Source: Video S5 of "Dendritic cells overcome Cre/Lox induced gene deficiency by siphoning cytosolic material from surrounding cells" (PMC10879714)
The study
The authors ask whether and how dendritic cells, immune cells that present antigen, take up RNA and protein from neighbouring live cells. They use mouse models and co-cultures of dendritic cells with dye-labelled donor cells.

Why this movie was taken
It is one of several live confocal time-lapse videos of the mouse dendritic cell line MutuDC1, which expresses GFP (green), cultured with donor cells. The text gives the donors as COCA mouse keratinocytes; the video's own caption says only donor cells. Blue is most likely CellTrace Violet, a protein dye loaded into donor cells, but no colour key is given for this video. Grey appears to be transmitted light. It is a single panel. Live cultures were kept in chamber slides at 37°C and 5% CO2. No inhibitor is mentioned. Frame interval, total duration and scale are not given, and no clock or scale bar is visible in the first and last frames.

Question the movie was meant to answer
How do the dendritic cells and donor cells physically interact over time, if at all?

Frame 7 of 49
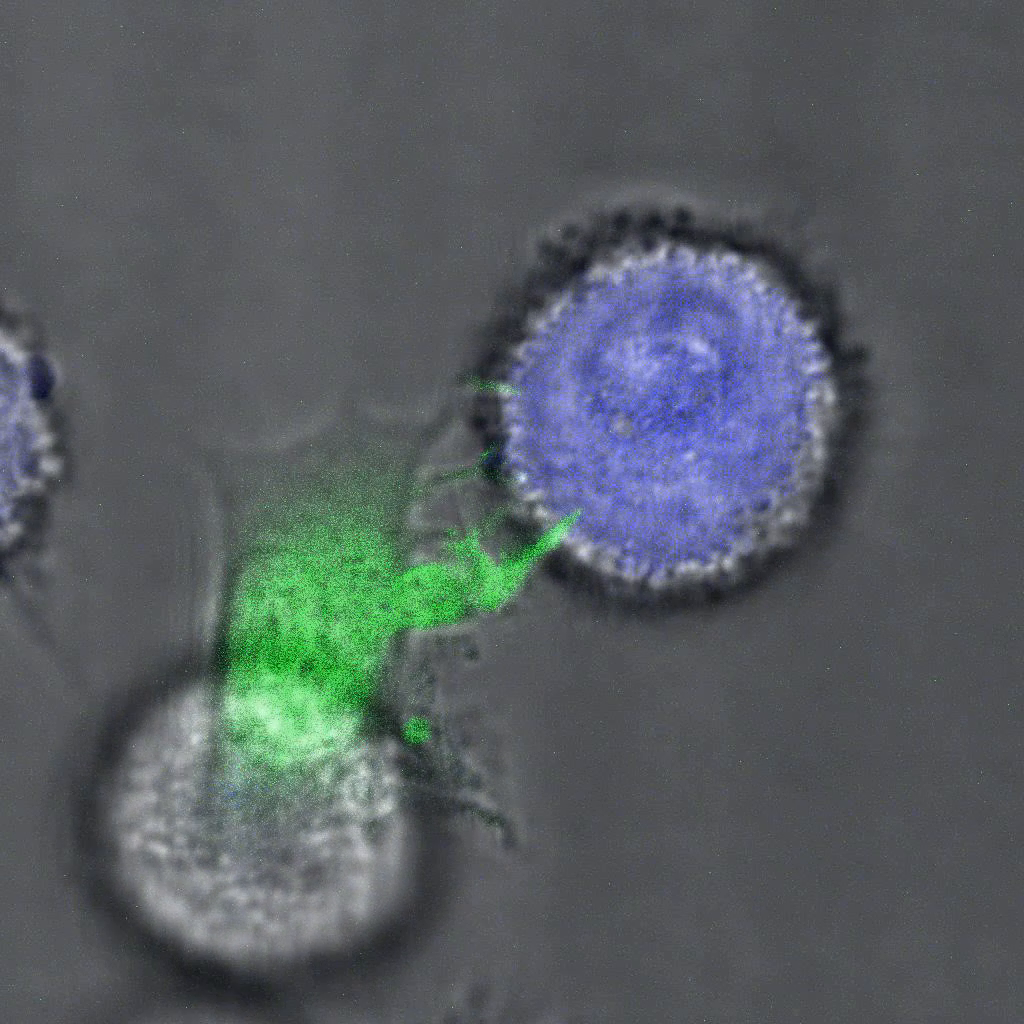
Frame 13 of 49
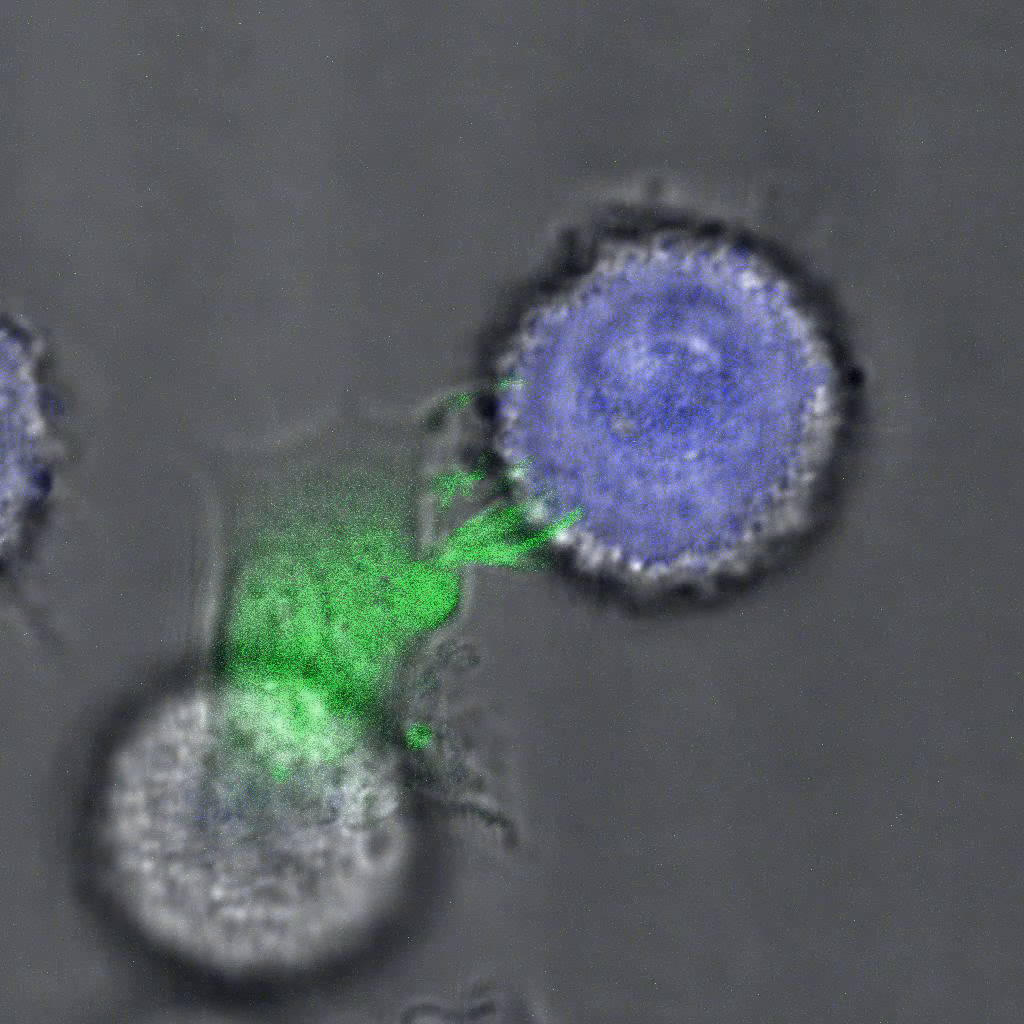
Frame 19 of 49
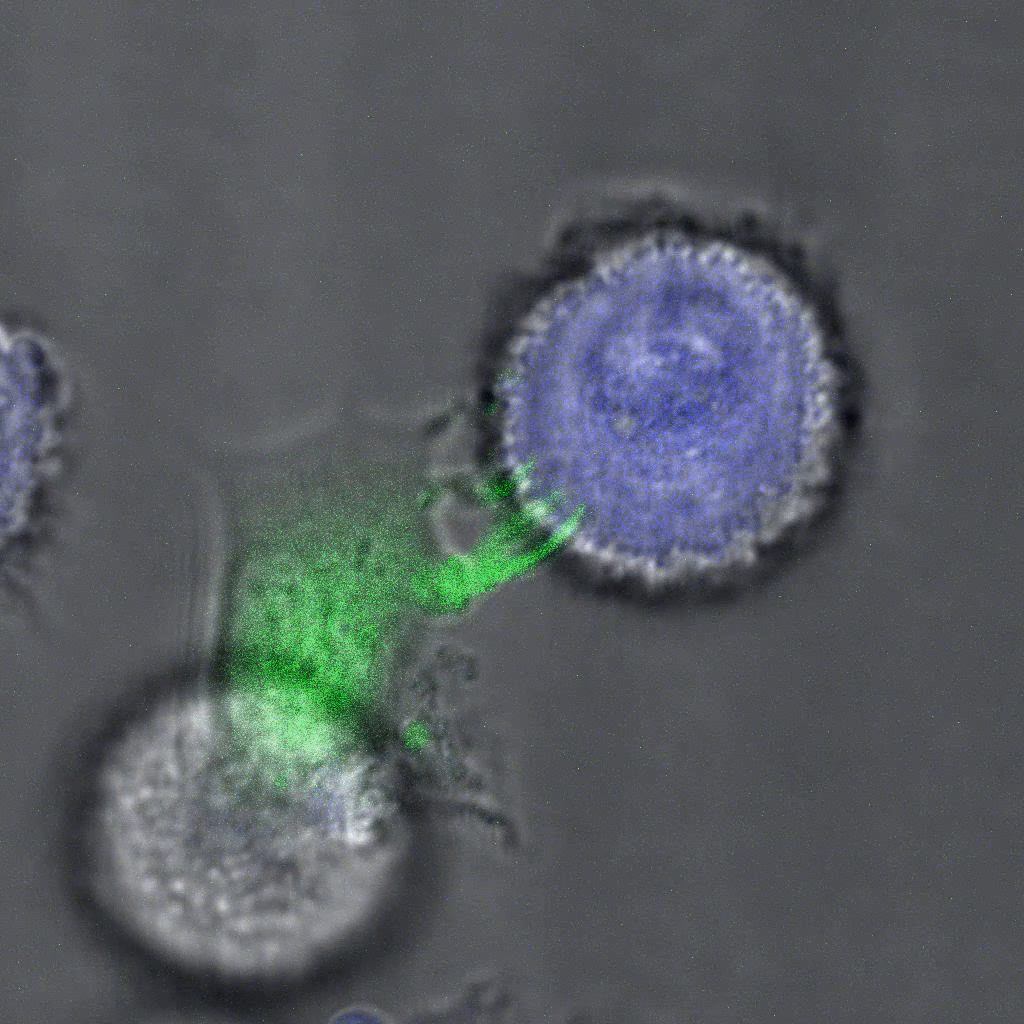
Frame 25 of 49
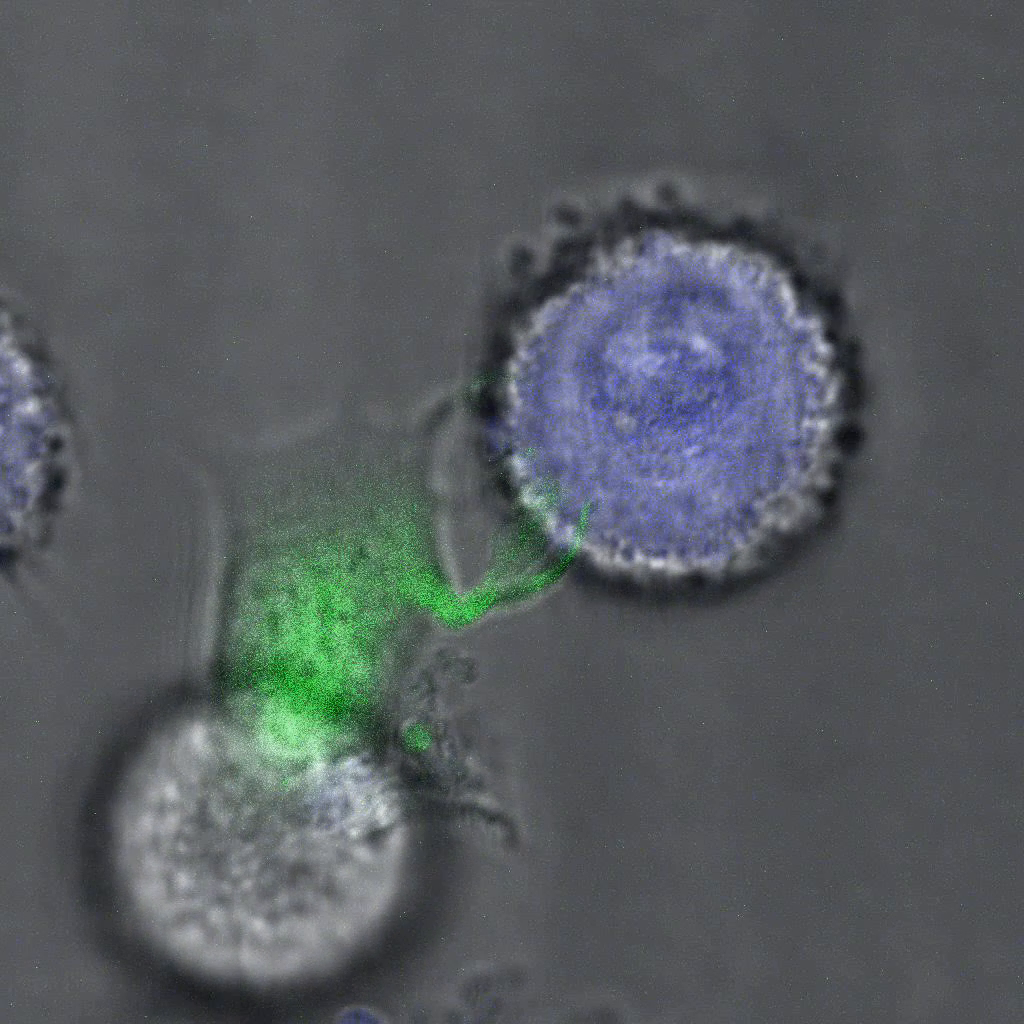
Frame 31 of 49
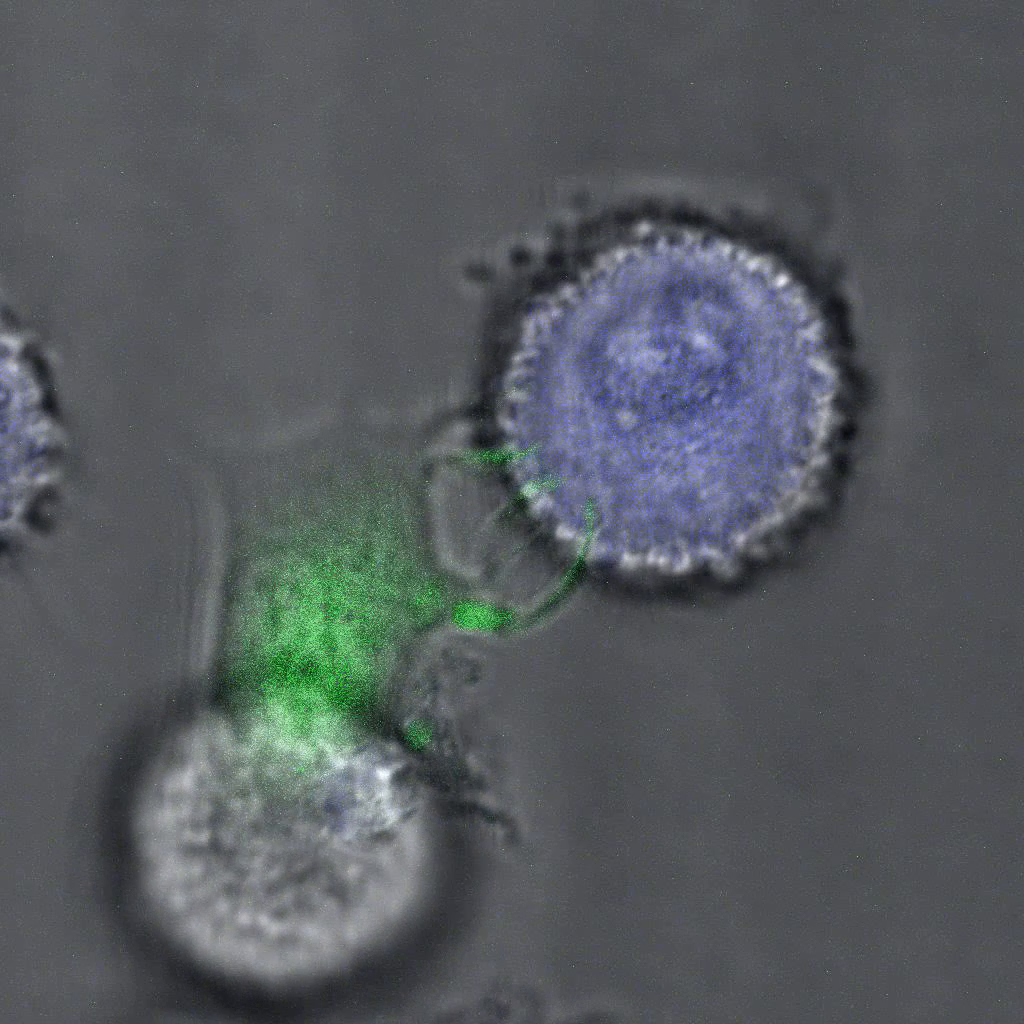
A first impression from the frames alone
One tip keeps nearly the same spot inside the donor outline through many remodelling events, perhaps in a pit or invagination. Seen: the lower tip ends at nearly the same place, about a tenth of a donor diameter inside its outline, while the arm behind it becomes thick, fanned, forked, thin and curved; it withdraws by frames 38-40. Inference: this outlasts everything else in the contact, so it is probably a specialised adhesion. GFP and donor dye overlap in the same optical section, which could mean that the tip indents or invaginates the donor instead of lying above or below it. Other work proposes that dendritic cells draw cytosol from live neighbours through long adhesive contacts (PMC9647004). Such a site would be the place to look.

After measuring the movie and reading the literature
One dendritic cell tip may dent its neighbour
In one cell pair, a thin finger of a dendritic cell keeps nearly the same place just inside its neighbour's outline for about 39 frames while the arm behind it changes shape, and the neighbour's dye is dimmer exactly along that finger, which suggests but does not prove a dent.

The test that would settle this, a side view with membrane labels, cannot be run: the movie is one merged optical plane of one dendritic cell and one donor. The adhesion idea is likewise untested.

Dendritic cells in this study take RNA and protein from live neighbours by contact. Here one GFP dendritic cell reaches a rounded, dye-filled donor with several thin processes. The first reader noticed that the lowest tip stays just inside the donor outline while its arm changes shape.

The persistence is real. Mapped around the donor, the tip makes one unbroken track from frame 1 to about frame 39, wandering about 4 px along the arc and lying on average 26 px inside a donor about 310 px wide. The stalk meanwhile thickens, forks, bends and largely leaves focus. But the tip deepens over time, its entry angle swings, and two other contacts also last more than 20 frames, so it is the longest-lived of 3 rather than an exception.

Does it lie in a pit? Donor blue along the lower tip is 0.68-0.76 of its flanks, against 0.994 (SD 0.031) at 29 other angles and 0.99 at the same place afterwards. Raw blue falls too, below all 15 positions of a second null. A simulated green ridge with unchanged blue, compressed as video, gave ratios of 0.89-0.94 with blue rising, not falling. Compression alone therefore does not explain the lower tip. It may explain part of the weaker dips at the other two: their ratios are low, but their raw blue is no lower than some null positions. A deficit that passes both measures is thus seen at 1 of 3 tips. Also against the reading, the donor edge is broad and channel noise is mixed, so a tip on a sloping surface remains possible at about 25%. I put a dent at the lower tip at about 60%, and a special adhesion at about 15%.

No other movie can test this: none of the four opened resolves a tip inside a blue donor.

The paper already says that dendrites press into the keratinocyte membrane and sustain contact, and the group's earlier perspective, the nearest other paper I opened, describes dendrites extending into a keratinocyte. What remains new is modest: a measured persistence of three insertion sites in one pair, and a local dye deficit at one of them. Nothing here shows material passing at the tip.

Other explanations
1. Lower tip lies over or under a sloping donor surface, about 25%. For: single plane, broad edge. Against: deficit relative to flanks at equal depth, back to 0.99 after withdrawal.
2. Dye dip is a compression or display artefact: lower tip about 10%, middle and upper tips about 40%. For: false ratios of 0.89-0.94 in the injection test, slope -0.28, raw-blue null not beaten at those two tips. Against, for the lower tip: size and raw-blue sign; JPEG injection gave no mean shift.
3. Successive tips replace one another at the spot, about 10%. For: unknown frame interval, faint f33-36, new stalk direction f37-39. Against: continuous track.
4. Open cytoplasmic bridge, under 5%. No GFP spread into the donor was seen; not tested with a transfer measurement.
5. Drift, repeated frames, bleaching: not the cause. Centre moves slowly (about 24 px in all), frame differences even; blue falls 73 to 29 but ratios are within frame.

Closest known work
PMC10879714 (source, opened): same contact, says dendrites press into the membrane and sustain contact; no persistence or dye measurement found. PMC9647004 (nearest other paper, opened, same group; its figure itself not viewed): "fang like dendritic projections", Figure 1 caption "extends its dendrites into a neighboring keratinocyte", proposes long-lasting adhesive contacts. Left as new: the frame-by-frame persistence of insertion sites and a dye deficit at one tip. Abstracts only, not opened: PMC11031382 (macrophage nanoprotrusions leave membrane on T cells), PMC3791455 (macrophage filopodia hold bacteria), PMC7070051 (podosome adhesions invaginate a membrane), PMC6689027 (force and filopodial adhesion lifetime).

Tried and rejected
Lower tip being unique: rejected, two others persist. My earlier claim of dents at 3 of 3 tips: withdrawn to 1 of 3 after the raw-blue null and the video-codec injection. Drift, repeats, bleaching: rejected. Clipping: at most 0.15% of crop pixels in checked frames. Mask-based ratio: too noisy, some frames at or above 1, replaced. Pixel-noise test of additive overlay: inconclusive, with a slope of unfavourable sign. Edge sharpness as proof of an equatorial plane: inconclusive. First H.264 run: no output, rerun successfully on a crop. Literature searches found no exact precedent in open titles and abstracts.

